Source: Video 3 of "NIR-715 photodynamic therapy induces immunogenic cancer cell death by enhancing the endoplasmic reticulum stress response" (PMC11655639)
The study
The authors synthesised NIR-715, a positively charged, near-infrared fluorescent small molecule, as a candidate photosensitiser for photodynamic therapy. They test what it does in cultured human esophageal cancer cells and mouse tumours, with and without exposure to visible light.

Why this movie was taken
It is part of the work on what happens inside single cells treated with NIR-715 and light. Live KYSE150 cells (human esophageal cancer line) are filmed after light treatment. Red is most likely the fluorescence of NIR-715 itself; blue is not explained for this movie (the paper uses DAPI for nuclei in fixed cells). Dose and microscope are not stated for this file; related live imaging used a 2 h incubation with the probe and structured illumination super-resolution microscopy. Single panel, 60 frames. The printed clock runs from 00:00 to 02:57, about 3 clock units per frame; whether it reads min:s or h:min is not stated. Scale bar 10 µm.

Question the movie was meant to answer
Where is NIR-715 in the cells after light treatment, and do its distribution and the appearance of the cells change over time?

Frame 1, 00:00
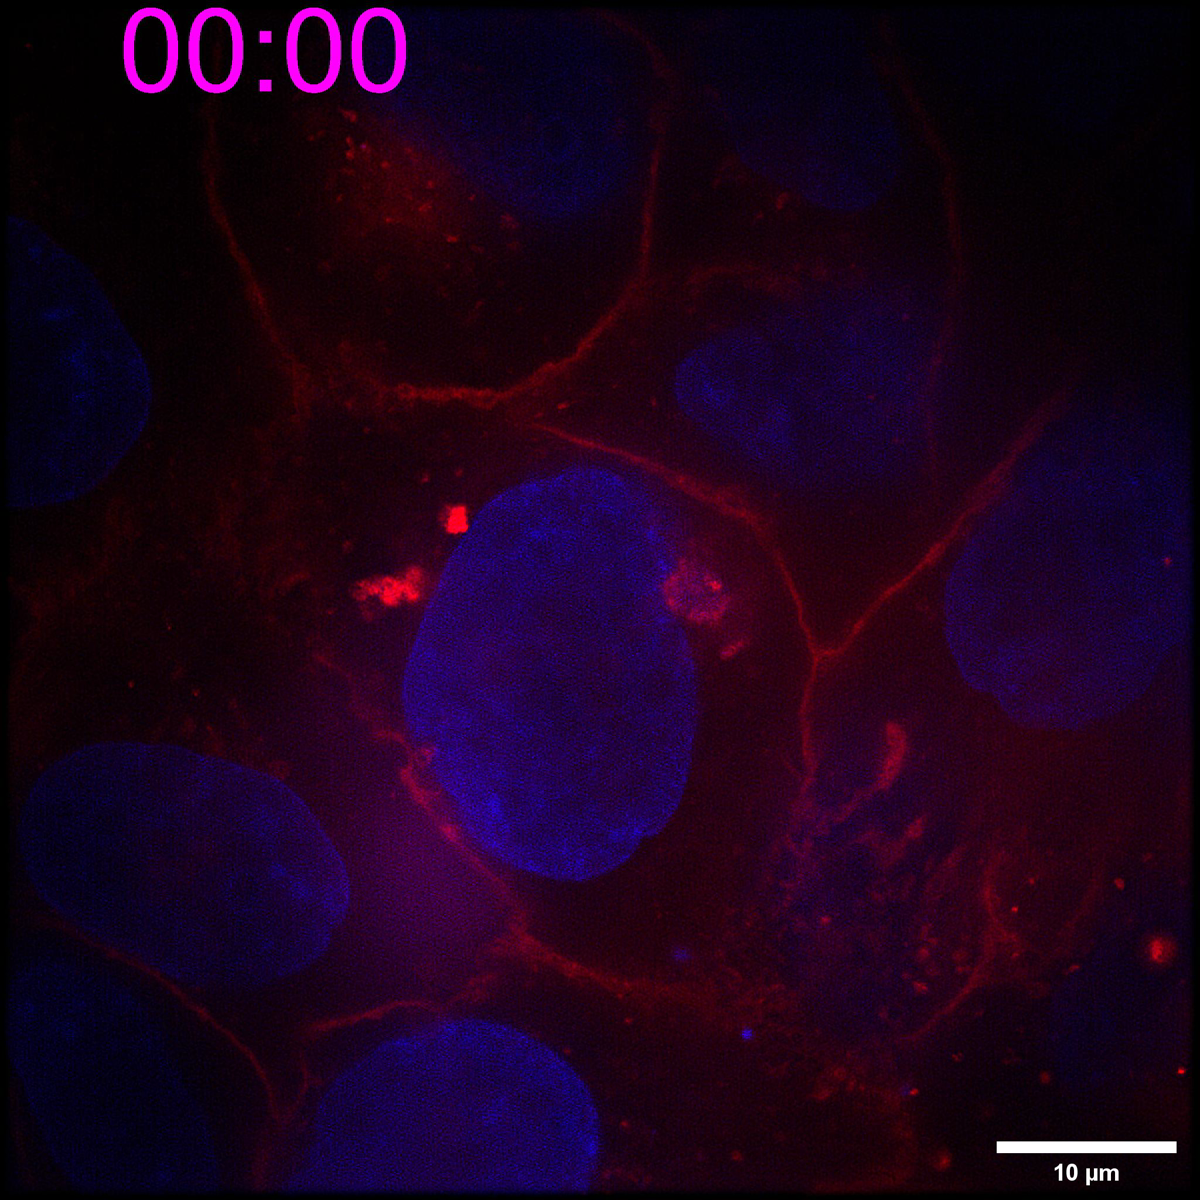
These are KYSE150 esophageal cancer cells packed into a sheet, each pressed against its neighbours along shared plasma membranes. The experiment asks where a cationic photosensitiser sits in them and what follows illumination. In photosensitisers generally, the light-excited dye passes energy to oxygen; the singlet oxygen formed reacts within about 10 nm (PMC5378799), so the membranes holding the dye are hit first. Lipophilic cations often bind negatively charged membranes or are drawn into mitochondria by their membrane potential, while endocytosis can carry them to lysosomes.

Light has already been given, so this is not an untreated baseline. Taking the probe signal as NIR-715, the dye lines the cell-cell borders as continuous seams meeting at three-cell junctions, and also fills small cytoplasmic puncta and a few intense clumps beside the central nucleus, probably endolysosomes or dye aggregates. A rounded body about 4 µm wide at that nucleus's other flank carries NIR-715 and also a weak DNA-dye signal, about twice that of the nearby cytoplasm, which the intense clumps lack. It could be a micronucleus or nuclear bud wrapped in dye-binding membrane, or a vacuole holding both dyes. No filamentous mitochondrial network is obvious.

The nuclei, presumably marked by a DNA dye, show only the faint NIR-715 haze of the surrounding cytosol. They are large and finely textured, without the condensation or fragmentation of late apoptosis, although the neighbour across the nearest three-cell junction already has a scalloped edge and the central nucleus a small notch near its lower tip. The borders show no clear blebbing, so the cells look structurally intact, although early damage could be invisible here.

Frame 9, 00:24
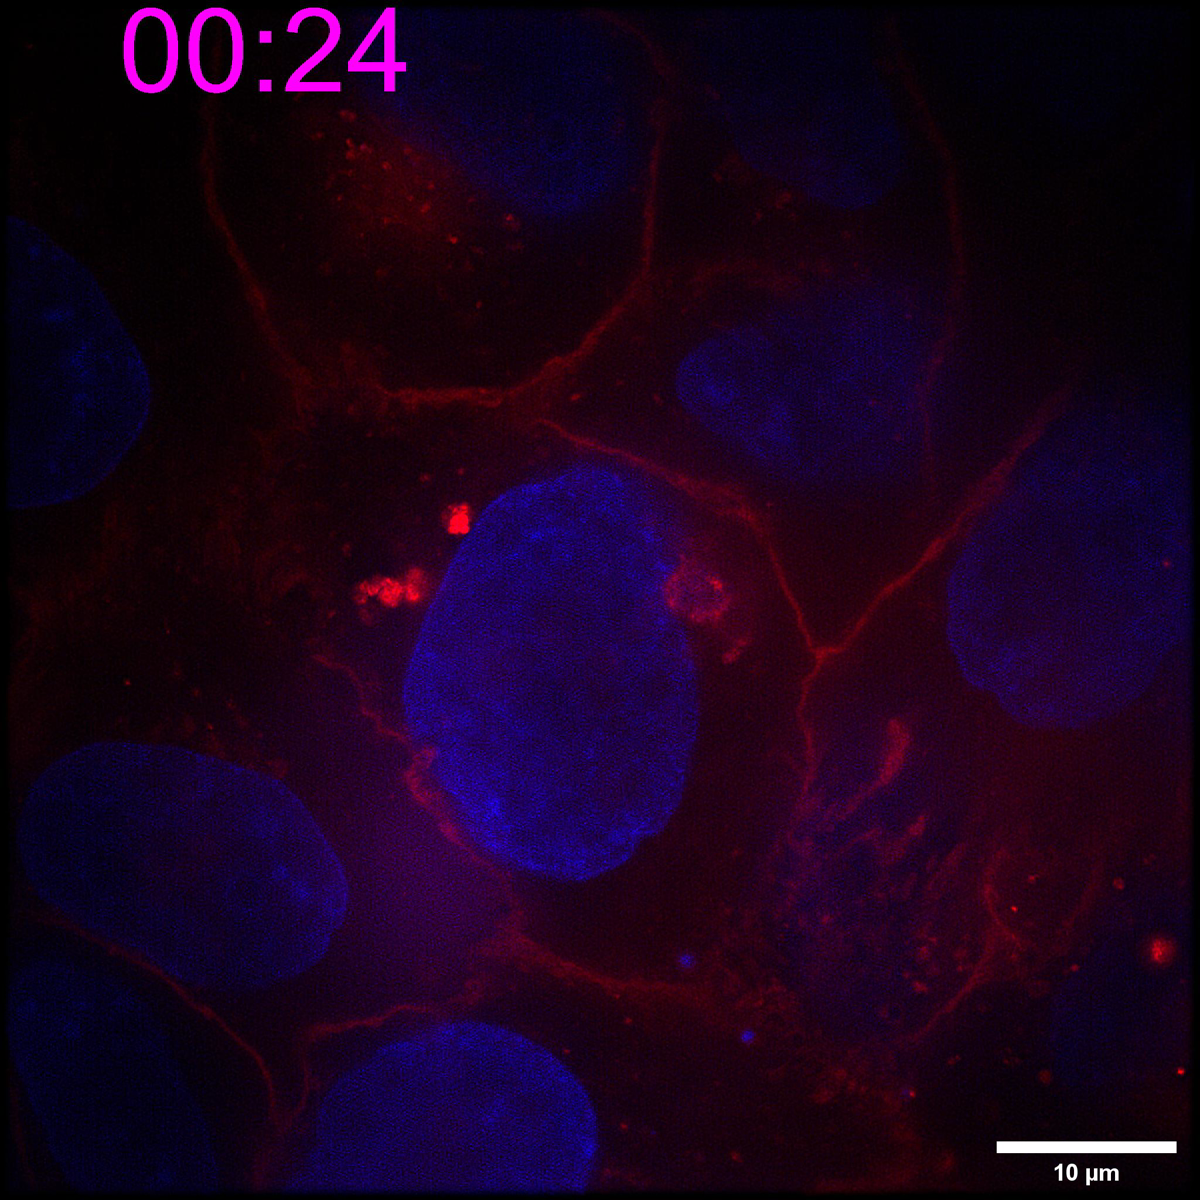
The cells hold their architecture over this interval, and NIR-715 stays where it was: along the plasma membranes and in the perinuclear clumps, with no visible shift into the nuclei. The nuclei keep their size and texture, and the sheet neither retracts nor visibly blebs, so any light damage has not yet become gross collapse.

The clearest change is subtle. The border hugging the central nucleus becomes wavier, and its stretch toward the next junction fades, while a thin extension at its other end sharpens. Contact remodelling or slackening of the membrane could do this, but so could a slight height change that brings a different part of a sloping contact into focus.

The rounded body beside the nucleus now looks more rim-stained, with a darker interior. That favours a membrane-bound vesicle or vacuole over a solid dye aggregate, although its origin remains uncertain. The intense clumps on the other flank barely move or disperse, so nothing here shows dye escaping from them into the cytosol.

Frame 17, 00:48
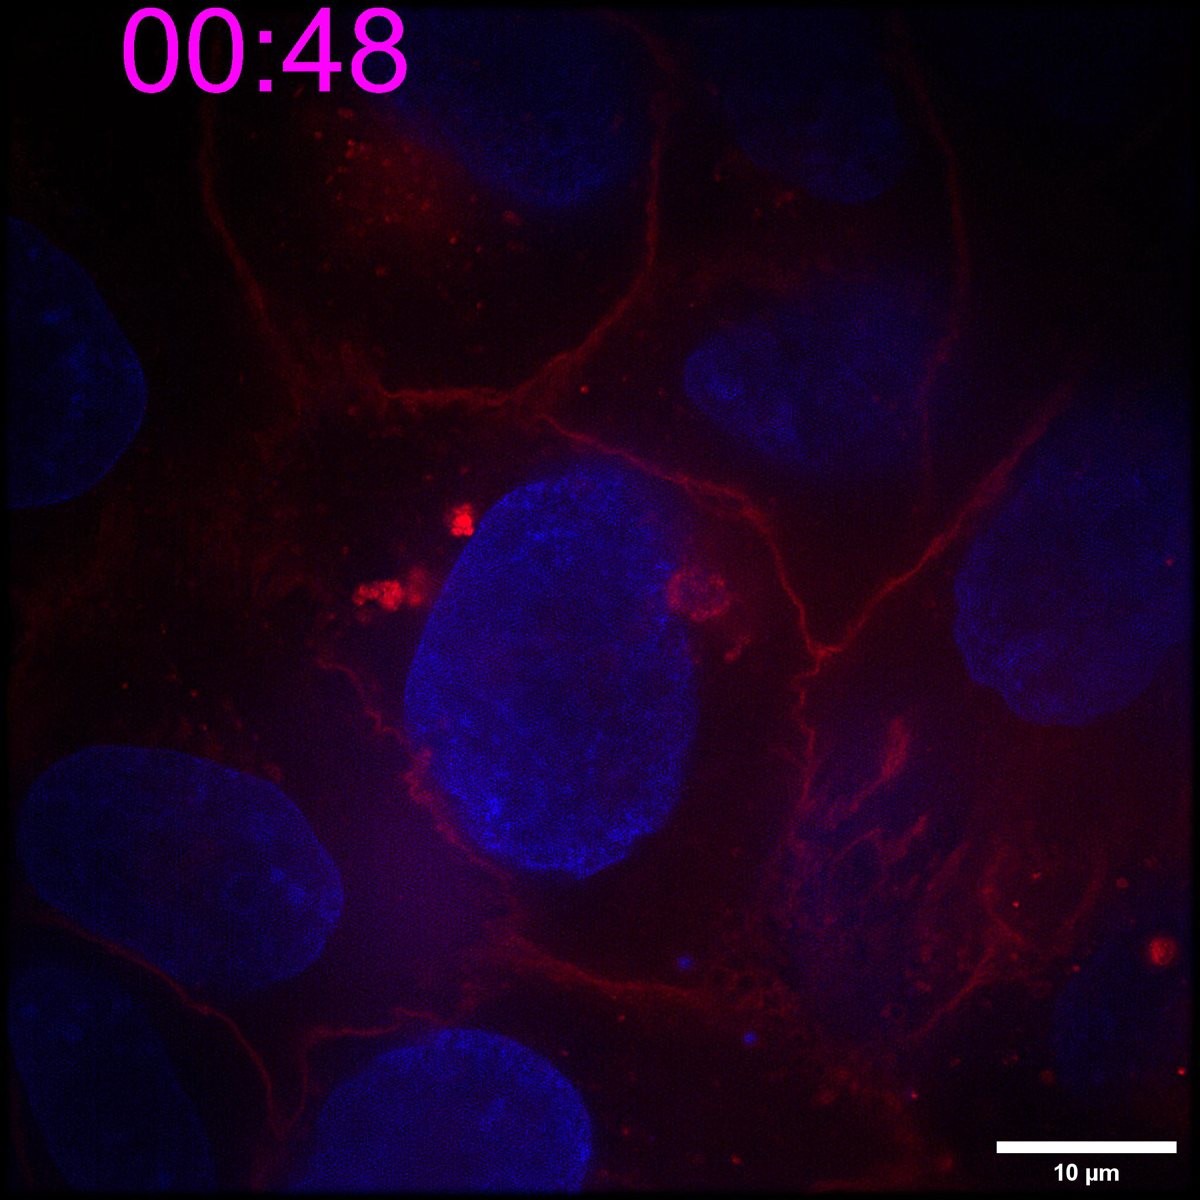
The sheet stays intact and NIR-715 keeps its pattern, but the cell borders go on buckling. The contact beside the central nucleus, partly a broad band at 00:24, gradually resolves into a thinner, finely crinkled line, and a kink develops just below the three-cell junction on the nucleus's other side. Other borders remain smooth, so the change is local. Loss of cortical tension or extra slack membrane at the contact could cause it, and photo-oxidised lipids are a possible trigger; without an unilluminated control, ordinary junction remodelling or a small focus change remains possible.

Dye-marked ridges over the neighbouring cell's faint nucleus look sharper and more continuous, probably surface folds coming into focus. The perinuclear clumps shift slightly and part of one dims, without a matching rise in the cytosol, so this is not evidence of rupture. Several nuclear outlines move by less than half a micrometre, too little to call shrinkage, and NIR-715 still does not accumulate in the nuclei.

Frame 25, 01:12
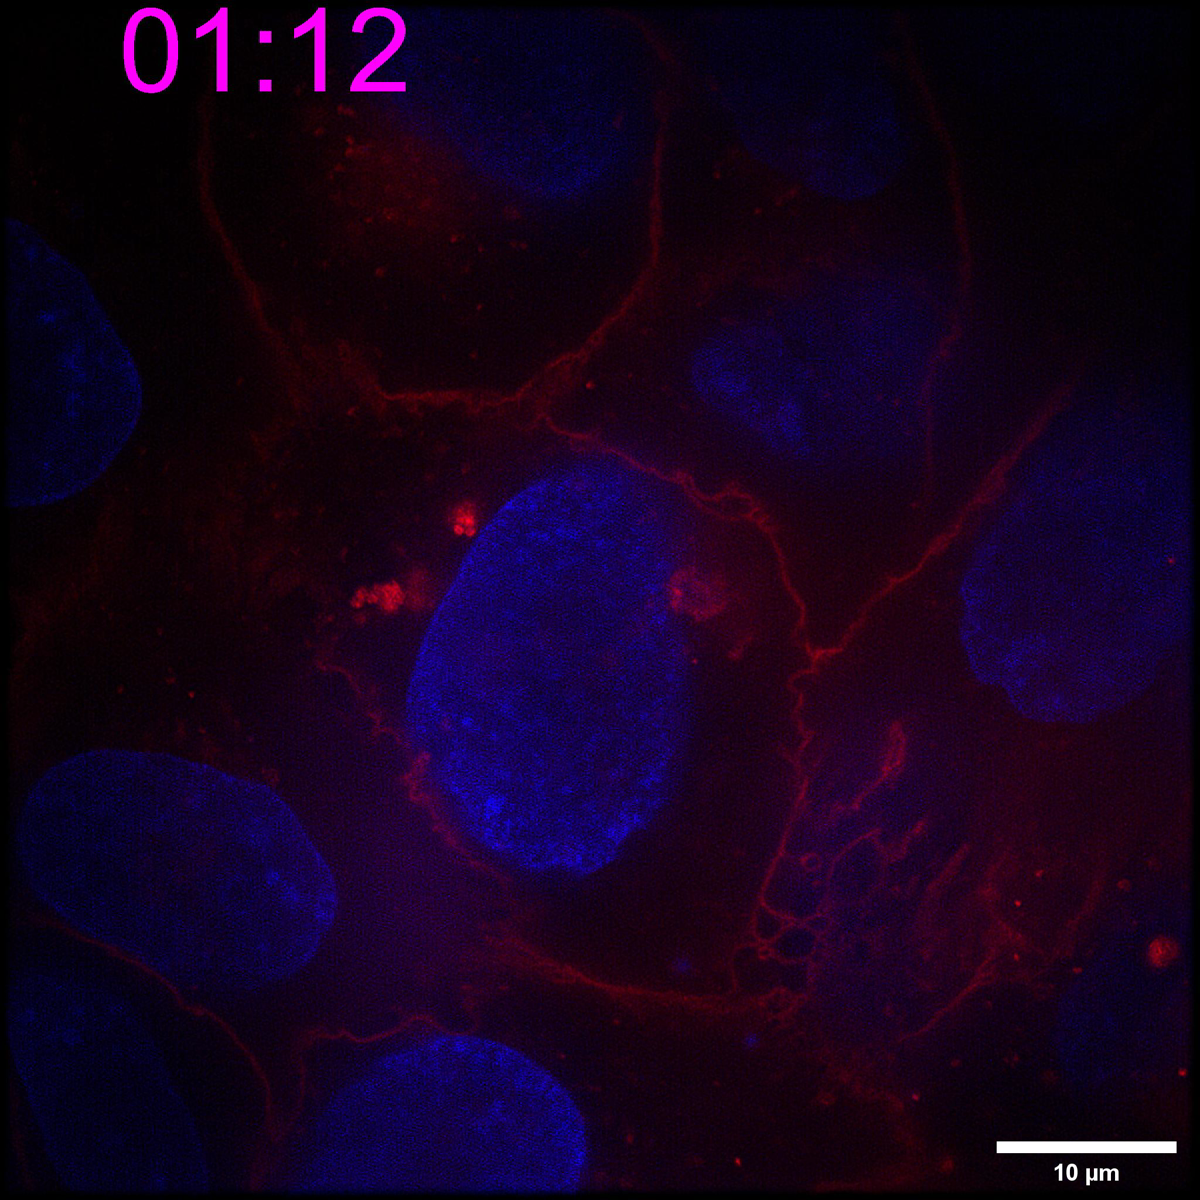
The membrane at one contact is now resolving into closed compartments as well as buckling. Below the three-cell junction, the wrinkled contact beside the central cell extends into a sharp line and, from about 01:03, a foam-like cluster of closed, dye-lined loops about 1–3 µm wide appears where the signal had been a fuzzy patch. Smaller loops bulge from the border above that nucleus. Their thin rims and dark interiors suggest blebs, or fluid-filled blisters between cells, cut in cross-section. Local detachment of membrane from its actin cortex, perhaps after photo-oxidation, could produce them, but the movie does not show cortex or lipid damage.

Faint rings already lay near this contact at 00:48, and several nuclear sections now shrink by about 5% while one edge of the central nucleus blurs. A section shifting to another height in the cells, or cells changing height, could therefore account for part of the change, so some loops may be existing folds and the nuclear narrowing is not yet evidence of condensation.

NIR-715 remains on membranes and in perinuclear clumps. Its diffuse signal in the cytosol has fallen by roughly a third since the start, in cells across the field, which argues against dye release into the cytosol and fits bleaching. The rounded perinuclear body's rim is less distinct, leaving its identity open.

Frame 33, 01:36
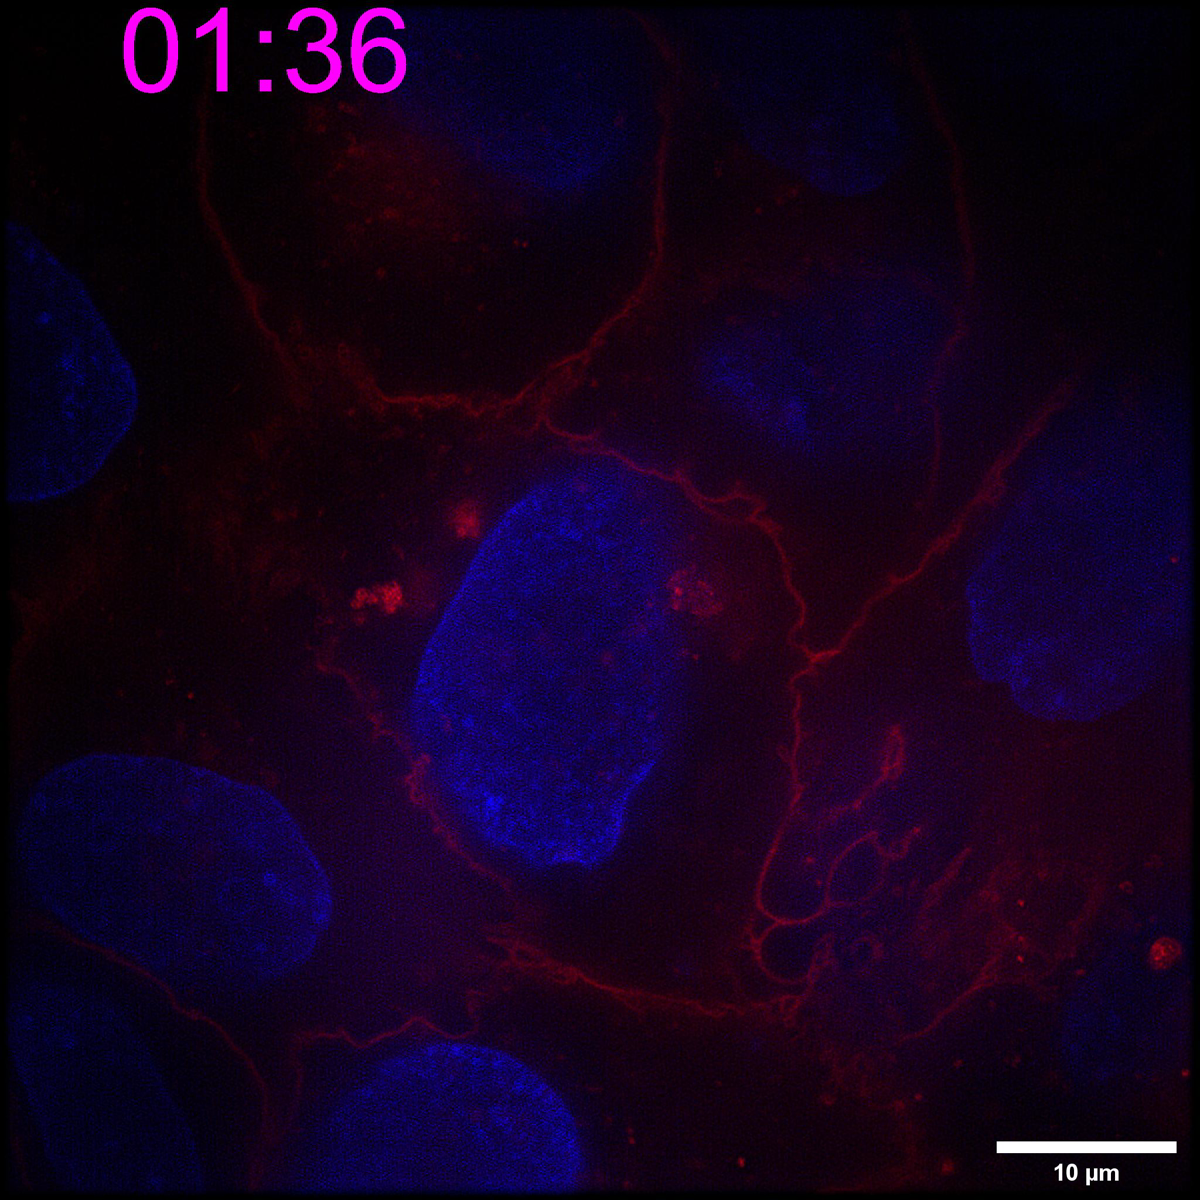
The membrane foam is coarsening. Below the three-cell junction a ring about 0.9 µm wide collapses to a dot by about 01:24, the smallest loops between the larger compartments disappear, and the dark compartment beneath them widens from about 2.4 to 3.4 µm, leaving fewer, wider arcs. At the same time the crinkled stretch of contact just below the junction straightens. Small blebs or blisters fusing with larger ones, as the contact is drawn taut, would do both; a section crossing the same folds at another height could do part of it. The loops above the nucleus flatten into the border.

The central nucleus is losing its smooth outline. From about 01:21 its lower flank, facing the looped contact, flattens and then turns inward by roughly 1–2 µm beside the notch it already had, with a sharp DNA-dye edge along the dent. The envelope could be folding as the nucleus loses volume or as cytoskeletal forces on it change, or a shifting optical section may be revealing an existing groove. Neighbouring nuclei narrow slightly, and none shows the dense chromatin clumps of apoptosis; the scalloped edge of the neighbour across the junction has been there since the start.

NIR-715 stays on membranes and in perinuclear clumps. The upper clump blurs, and the rounded perinuclear body now looks granular rather than rimmed, weakening the single-vacuole reading and better fitting a cluster of small vesicles.

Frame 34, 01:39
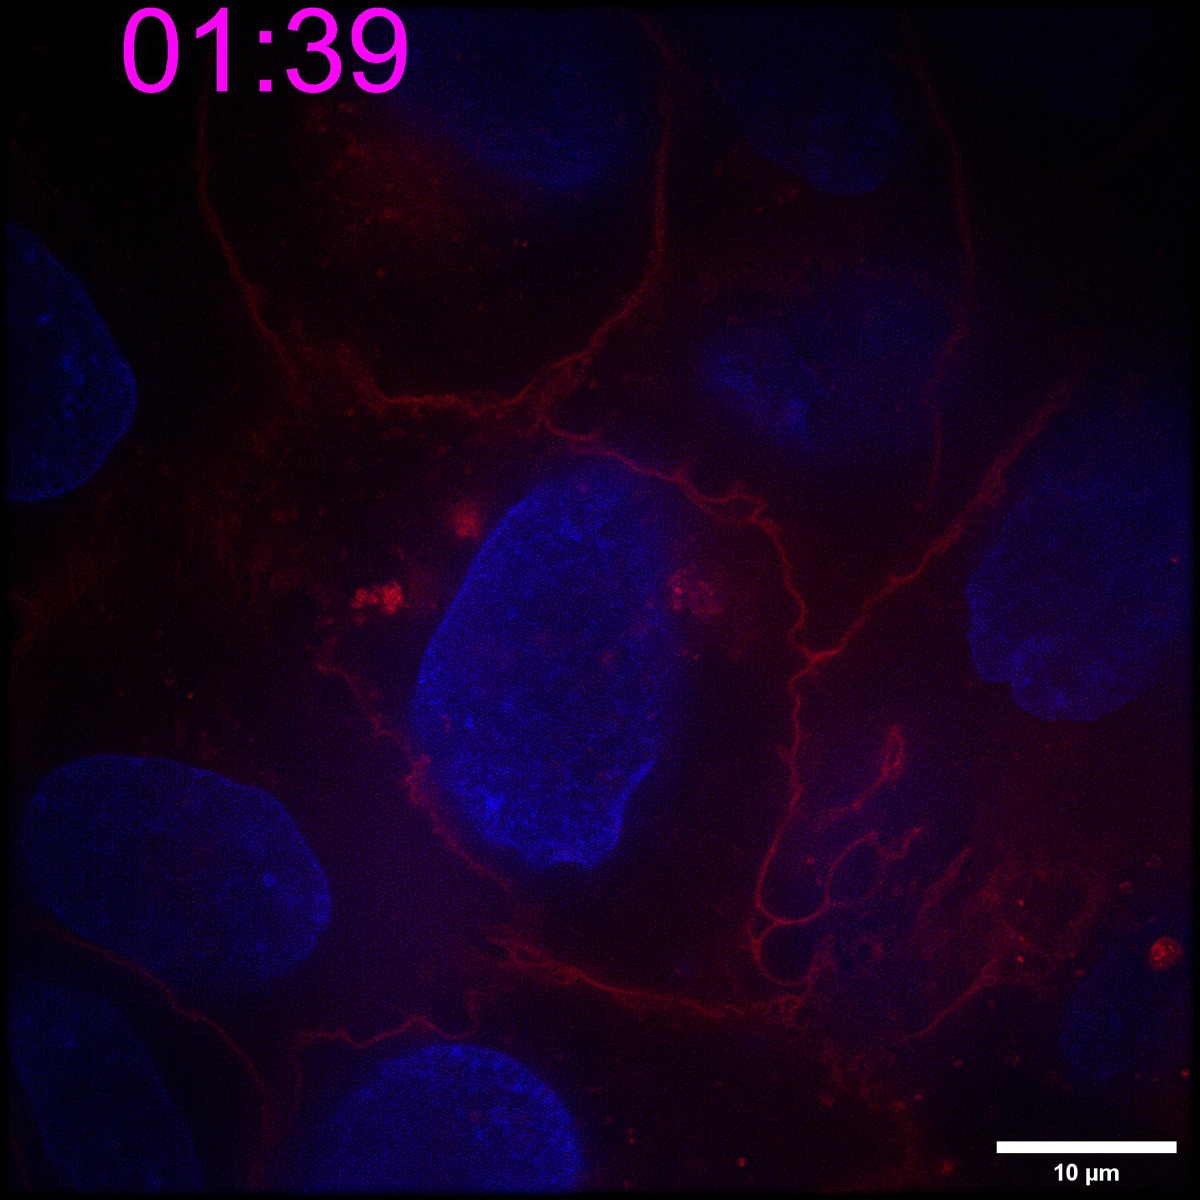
The cells barely change over this single clock step, and the central nucleus keeps its inward fold. The dent in its lower flank and the small notch at its tip hold their shape, so the deformation persists beyond one frame, though a shifted optical section could still be revealing a pre-existing fold. The neighbouring nucleus across the three-cell junction keeps the scalloped lower edge it had from the start, so irregular nuclear outlines in this sheet need not be a response that began during filming. Neither nucleus shows the dense chromatin clumps of apoptosis.

The membrane loops below that junction keep their arrangement. If the clock reads h:min, three minutes of stability would argue against blebs that quickly inflate and retract, and favour stable blisters or folds; if it reads min:s, three seconds is too short to tell. NIR-715 stays on the plasma membranes and in the granular perinuclear clusters, with no visible release into the cytosol or build-up in the nuclei.

